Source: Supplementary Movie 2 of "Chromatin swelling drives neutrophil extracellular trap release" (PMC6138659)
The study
The authors isolate neutrophils from the blood of healthy human donors, stimulate them to undergo NETosis, the process by which neutrophils can release their own DNA as NETs, and follow single cells in real time by fluorescence and atomic force microscopy to study its biophysics.

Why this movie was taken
It is the single example cell used for the basic description of NETosis. The neutrophil was stimulated with 100 nM PMA (phorbol-myristate acetate) in a flow chamber. Chromatin is stained with Hoechst 33342 (blue) and the cell membrane with PKH26 (red). Single panel, live-cell confocal laser scanning microscopy with a 60x objective, one frame every 2 min, 80 frames. The printed clock (h:min:s) runs from 00:34:00 to 03:12:00; the paper's times count from stimulation, so the first minutes after PMA are not shown. Scale bar 5 µm.

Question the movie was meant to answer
How do the chromatin and the cell membrane of a neutrophil change in shape, area and position over time after PMA stimulation, and when?

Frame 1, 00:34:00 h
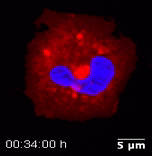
This is a human neutrophil, a short-lived white cell that crawls to infections, engulfs microbes and empties toxic granules onto them. Its chromatin is mostly silent, tightly packed heterochromatin in a lobed nucleus that deforms easily as the cell squeezes through tissue. PMA bypasses surface receptors and activates protein kinase C directly. In other work this drives NADPH oxidase to make reactive oxygen species, and granule proteases such as elastase then reach the nucleus and help loosen the chromatin, until DNA can be expelled as a NET. The experiment asks when the chromatin swells and the membrane changes shape or opens, seen through Hoechst on DNA and PKH26 on membranes.

At 34 min the cell is activated but structurally intact. It has flattened on the substrate to about 20 µm across, well beyond the size of a resting round neutrophil, with thin, angular margins that suggest adhesion and actin-driven spreading. The chromatin is still compact, with two lobes joined by a narrower bridge and a sharp border, so the nuclear envelope is probably still confining it. PKH26 also marks internal spots and a large cluster in the nuclear hollow, probably endocytosed membrane gathered near the centrosome. No DNA lies outside the nucleus.

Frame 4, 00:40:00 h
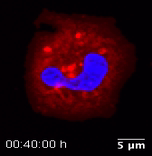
The cytoskeleton is still working inside a cell that stays anchored: over 6 min the nucleus shifts by 1 to 2 µm while the cell's footprint barely changes. The smaller lobe travels slightly farther than the larger one, so the bridge between them lengthens, as expected if motors or actomyosin pull on a soft, lobed nucleus. The chromatin remains compact and sharply bordered, so this is transport and deformation rather than swelling.

Membrane traffic is active too. The PKH26 cluster in the nuclear hollow breaks into smaller spots within the first 2 min, and thin PKH26-labelled strands then extend from a spot beneath the bridge. These are probably membrane tubules drawn out along microtubules; their convergence there leaves the centrosome's position less certain than I suggested.

At the margin, one notch fills in by 36 min while another deepens, so local protrusion and retraction continue, probably actin-driven, with no sign of membrane rupture.

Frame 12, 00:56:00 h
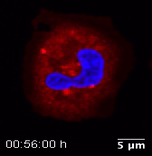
The nucleus is still being reshaped as a soft, enclosed body, but the stretch seen earlier has reversed. The smaller lobe moves toward the larger one by about 1 µm, shortening the end-to-end span, and in the last few minutes the larger lobe bends into a hook. Cytoskeletal forces on the nucleus therefore seem to fluctuate rather than pull steadily one way.

The chromatin's own organisation changes less than it seems to. Hoechst looks patchier with a brighter rim by 54 to 56 min, but faint dim patches in the smaller lobe and bridge were present from the start, and the brightest parts were clipped until the signal dimmed. They are probably chromatin-poor zones between heterochromatin blocks. Only the clearer rim may be new, and it could mean heterochromatin held at the envelope. The nuclear section is slightly smaller, about 43 against 46 µm², so there is no swelling.

The strands beneath the bridge are gone within a few minutes, and the cluster in the nuclear hollow disperses and fades. The outline stays anchored while PKH26 dims most at its edge, leaving a rounder, brighter centre. The cell body is probably drawing inward from a thin, adherent margin, although bleaching or defocus may contribute.

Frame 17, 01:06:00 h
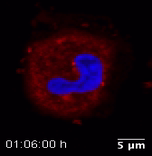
The neutrophil is giving up its spread shape and rounding, which fits the inward drawing I suspected earlier. From about 60 min the thin margin fades and breaks into PKH26-positive spots, and by 66 min a smoother, rounder body remains with faint membrane beyond it. Loss of actin-supported adhesion is the probable cause; in other work actin disassembly comes before microvesicle shedding and the later steps of NETosis (PMC7502743). Some spots and a short strand lie up to 2 µm outside the former edge, so retraction alone cannot explain them; the cell is probably also shedding vesicles or extending thin tubules.

Internal membranes reorganize too: the cluster in the nuclear hollow is nearly gone, and one bright spot travels over 2 µm to the cell edge, mostly after 62 min.

The nucleus first shrinks in section, from about 43 to 38 µm² by 64 min, as its ends draw together. It may be compacting, or being lifted and tilted as the cell rounds. Then the direction reverses: by 66 min the section is back to 42 µm², the bridge is thicker and the bright rim softer, while total Hoechst in the section holds. That is what the first loosening of chromatin should look like, though one 2 min step could still be a change of tilt.

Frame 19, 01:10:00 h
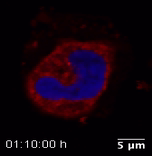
The chromatin is now clearly swelling, so the slight growth at 66 min was its beginning. Over 4 min, and faster after 68 min, the nucleus lengthens from about 11 to 14 µm and its section grows from 42 to 70 µm², with both lobes and the bridge thickening. Hoechst nearly halves in brightness and its bright rim disappears, yet the total in the section falls only about a tenth: mostly the same DNA spread through a larger space rather than bleaching or lost focus. Probably, histone cleavage or modification has weakened chromatin packing, so the polymer expands under its own entropic and osmotic pressure. The crescent persists, but its border facing the hollow becomes graded, suggesting that the envelope or lamina is yielding. In fixed cells from the same study lamin B1 is broken at the start of swelling; Hoechst alone cannot show it here.

Meanwhile the cell body keeps retracting, most strongly across the hollow from the nucleus, leaving PKH26-positive remnants outside it. The shrinking body and swelling nucleus now leave only a thin strip of cytoplasm beside the larger lobe. No DNA lies outside the cell.

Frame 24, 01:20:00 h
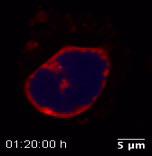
The chromatin swells until it fills nearly all of the cell section. Most of this happens from 70 to 74 min and little is left after 76 min. The lobes and bridge merge into one mass covering about 120 µm², some 70% more than at 70 min, and Hoechst becomes dim and even, so the dense heterochromatin domains are probably dispersing. The lobed boundary is lost, which strengthens the case that the envelope has opened, though no marker shows it directly.

The cell outline does not grow; its section even shrinks by about a tenth, so the chromatin gains space by displacing cytoplasm and its share of the section rises from about 40% to over three quarters. PKH26-labelled membranes are pressed into a bright rim, with a dense patch beside the former smaller lobe, and the old hollow survives as a wedge and an enclosed island. Swelling probably stops because the plasma membrane and its cortex resist the chromatin's pressure. The rim stays continuous and no DNA escapes.

Outside, the abandoned membrane fragments round up into vesicle-like bodies, while the straight cell edges suggest that some anchorage persists.

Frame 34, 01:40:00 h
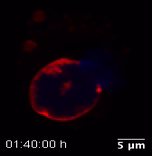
The plasma membrane gives way between 98 and 100 min, and chromatin enters the extracellular space: NET release has begun. The PKH26 rim now has a gap of about 5 µm, through which a diffuse Hoechst cloud spreads roughly 5 µm outward while Hoechst throughout the interior drops by about a third.

From 80 to 96 min the cell was rounding under load. Its straight edges bowed out and its long axis shortened from about 17 to 14.5 µm, as expected if the last anchors let go and internal pressure pushed a weakened cortex toward a sphere, probably taller than before.

The final steps come quickly. One corner keeps a faint tether until about 94 min. Between 96 and 98 min, with the tether gone, the wall there jumps inward by 1 to 2 µm while the opposite wall shifts outward a few tenths, as if the last anchor had snapped and the cell recoiled or tipped. The rim is still continuous at 98 min but opens at that same side by 100 min. Residual adhesion may therefore have weakened the membrane there, or its sudden loss may have shifted load onto it.

Failure is local: the rest of the rim keeps its curve, and one torn edge gathers into a bright PKH26 knot, probably recoiled membrane. The enclosed membrane island barely moves, suggesting that the remaining chromatin behaves as an entangled gel, with swelling pressure driving only part of it out so far.

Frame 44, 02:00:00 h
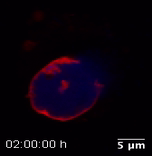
The open cell has settled into a new balance: after the burst of release, the chromatin pushes out no further. The gap stays a little over 5 µm wide and the rest of the PKH26 rim hardly moves, so the rupture has probably relieved most of the pressure that would tear it further. The bright knot at the torn edge loosens by 104 min into a thin, shifting flap, as expected of slack membrane.

Hoechst brightens at the opening from 102 min, then increases progressively deeper into the cell and is nearly even by 120 min; the near cloud brightens with it until about 104 to 108 min, then slowly fades. Total Hoechst roughly doubles, which redistribution of the same stained DNA cannot explain, and the enclosed membrane island barely moves, arguing against bulk chromatin flow. More likely, dye enters through the hole, its advance slowed by binding to DNA, or escaping proteins expose more binding sites. Neighbouring cells in the same recording also brighten again around the time they open, so this is a general consequence of losing the barrier. Brightness therefore no longer measures DNA amount. Hoechst also appears within the membrane wedge left from the nuclear hollow, while a small pocket beside it stays dark, probably trapped cytoplasm or a vacuole.

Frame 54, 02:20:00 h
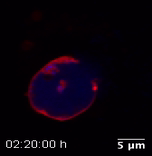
The ruptured cell is now mostly a passive shell holding expanded chromatin, with slow rearrangement at its torn edge and around trapped membranes. The gap stays close to 5 µm, so the tear does not extend. Hoechst inside stays even but still rises by about a quarter until 136 min, as dye uptake or unmasking of DNA finishes, then slips back by 140 min. The cloud outside the opening keeps fading, probably as loose chromatin disperses or drifts out of the confocal plane. Very faint Hoechst flecks farther out by 140 min may be dispersed strands, but they are near background.

The slack flap at the torn edge folds back between about 130 and 134 min into a compact PKH26 knot, which persists while the adjoining rim settles inward by roughly half a micrometre. The enclosed island shifts by a similar amount away from the opening, so the contents are yielding with the wall. With little pressure behind it, free membrane probably curls or sticks to itself.

Hoechst strengthens much more within the membrane wedge and one end of the enclosed island than in the surrounding chromatin, and more faintly along the PKH26 rim. DNA may be binding to membranes or granule proteins there, although dye partitioning into lipid could look similar. The dark pocket persists, so some compartments still exclude chromatin.

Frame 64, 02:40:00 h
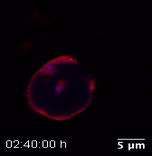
The open cell is now losing Hoechst signal from its interior, but whether DNA is leaving is uncertain. The dimming is steady and almost even, and by 160 min the interior keeps about a third of its 140 min signal. Loose DNA may be escaping through the gap or above the plane, perhaps after cleavage by nucleases, yet no cloud builds up outside. Most neighbouring ruptured cells in the same recording, opened at different times, fade steeply over these same minutes, which points to a shared cause such as bleaching, depletion of dye from the medium or focal drift. The fading is faster than the slow dimming of this cell while it was sealed, so ordinary bleaching alone may not be enough.

Hoechst persists in the membrane wedge, one end of the enclosed island and, more faintly, along the whole PKH26 rim. A uniform loss would not spare them, so DNA held by membranes or granule proteins, or dye held in lipid, is probably more resistant.

The rim beside the torn edge settles inward by roughly another half micrometre, and the gap narrows to about 4.5 µm. Its PKH26 knot dims and elongates by 150 min, and from about 152 min a faint strand points into the opening rather than outward. Slack membrane is probably folding inward as internal support weakens.

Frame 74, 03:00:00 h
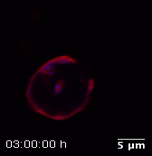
The ruptured cell now looks like a nearly empty membrane shell in this plane, with a few trapped deposits. Interior Hoechst continues to fall and is close to background by about 170 min, while the membrane wedge and one end of the island lose only about a fifth of their peak signal and a fainter trace remains along the rim. The loss is therefore selective, but no outflow is visible and neighbouring ruptured cells keep fading over the same minutes, so loss of dye, bleaching and escape of DNA cannot be told apart. Emptiness of stain is not proof that the DNA has gone.

The island stays nearly in place relative to the rim even as the chromatin signal around it vanishes. It may be held by DNA below detection or anchored above or below the plane, so its stillness was weaker evidence for a chromatin gel than I suggested.

The gap stays a little over 4 µm, while the wall below the torn edge flattens inward by about half a micrometre, as expected of a poorly supported membrane. The inward strand gives way to a faint PKH26 spot that shifts position inside the opening, probably a loose membrane end moving in and out of the plane.

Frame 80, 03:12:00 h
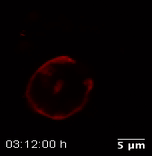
The ruptured cell is close to a mechanical end state: an open, passive membrane shell that changes only slowly. Over these 12 min most of the PKH26 rim, the gap of a little over 4 µm and the enclosed membrane island stay in place. The poorly supported wall below the torn edge still settles inward by 0.2 to 0.3 µm, at about the same slow rate as before, so the shell has not quite stopped relaxing. The torn edge moves most. Its loose end flickers in and out of view, then joins the knot as a small inward hook by 192 min, which supports the earlier guess of a slack flap crossing the focal plane.

Hoechst in the membrane wedge and island holds nearly steady through 190 min, so this DNA, or dye held in lipid, is bound much more firmly than what left the interior. Its complete disappearance in the last frame, in this cell and every neighbour at once while PKH26 persists, is a missing Hoechst channel rather than final DNA release.

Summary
PMA drives a neutrophil from active remodelling into rupture, apparently powered by its own chromatin. From 34 to about 60 min the cell stays spread, moving its membranes and bending a compact, lobed nucleus. From about 60 min the thin margin withdraws and the body rounds, leaving PKH26-labelled remnants, while the nuclear section contracts slightly. Chromatin starts to swell between 64 and 66 min and nearly fills the cell section by 76 min, pressing membranes into a rim. In other work, oxidants and granule proteases help loosen chromatin, and entropic expansion then stretches the cell until it breaks (PMC10418979); here, such swelling probably supplies the pressure, while the cortex and plasma membrane resist it. The cell rounds further, loses its last visible tether after 94 min, recoils by 98 min, and opens on that side between 98 and 100 min as a Hoechst cloud emerges. The gap then narrows slowly from a little over 5 to about 4.3 µm. Interior Hoechst roughly doubles after rupture, probably by dye entry, fades from about 138 min and nears background by about 170 min, leaving an open shell with trapped deposits. Most neighbouring ruptured cells fade over the same minutes, so this fading is not proof of DNA loss. The absent Hoechst at 192 min is a lost channel, missing in every cell of the field.

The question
The movie answers this clearly for the sequence in one optical plane, but only partly for mechanism. The chromatin section is compact and mobile at about 46 µm², falls to 38 µm² by 64 min, then expands to about 120 µm² by 76 to 80 min, loses its lobes and takes over the cytoplasm. The cell's section shrinks throughout, from about 20 µm across at 34 min to about 14 by 11 µm at 98 min, as the margin retracts and the body rounds. The rim is continuous at 98 min and open at 100 min, with chromatin outside. Later the outline changes only by slow inward settling of the wall beside the tear. Total volume, chromatin above or below the plane, envelope rupture and forces remain unresolved. Other cells in the same recording go through the same sequence but open at different times, roughly 80 to 120 min.

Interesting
1. The neutrophil leaves membrane outside its retreating edge before chromatin clearly swells, and some fragments round into vesicle-like bodies. It may lose adhesive membrane that could otherwise buffer rupture. Shedding is fairly certain, its role speculative. Test: image actin and integrins with PKH26, and alter adhesion.

2. The rim opens once, on the side where a faint tether lasted longest, within a few minutes of the tether's loss and an inward jump of the wall there, and the tear never widens. Release of the last anchor may trigger or site the rupture, and pressure release may stop the tear. The order is visible, but one cell cannot establish cause, and tipping of the cell could add to the jump. Test: map rupture sites on adhesive micropatterns with a cortical actin reporter.

3. Hoechst persists in the membrane wedge, one end of the island and faintly along the rim after the interior fades. Membranes or granule proteins may hold DNA, though dye in lipid is possible; confidence is low to moderate. Test: use histone antibodies, granule markers, DNase and a second DNA dye in z-stacks, with fresh dye added late to ask whether the interior is truly empty.

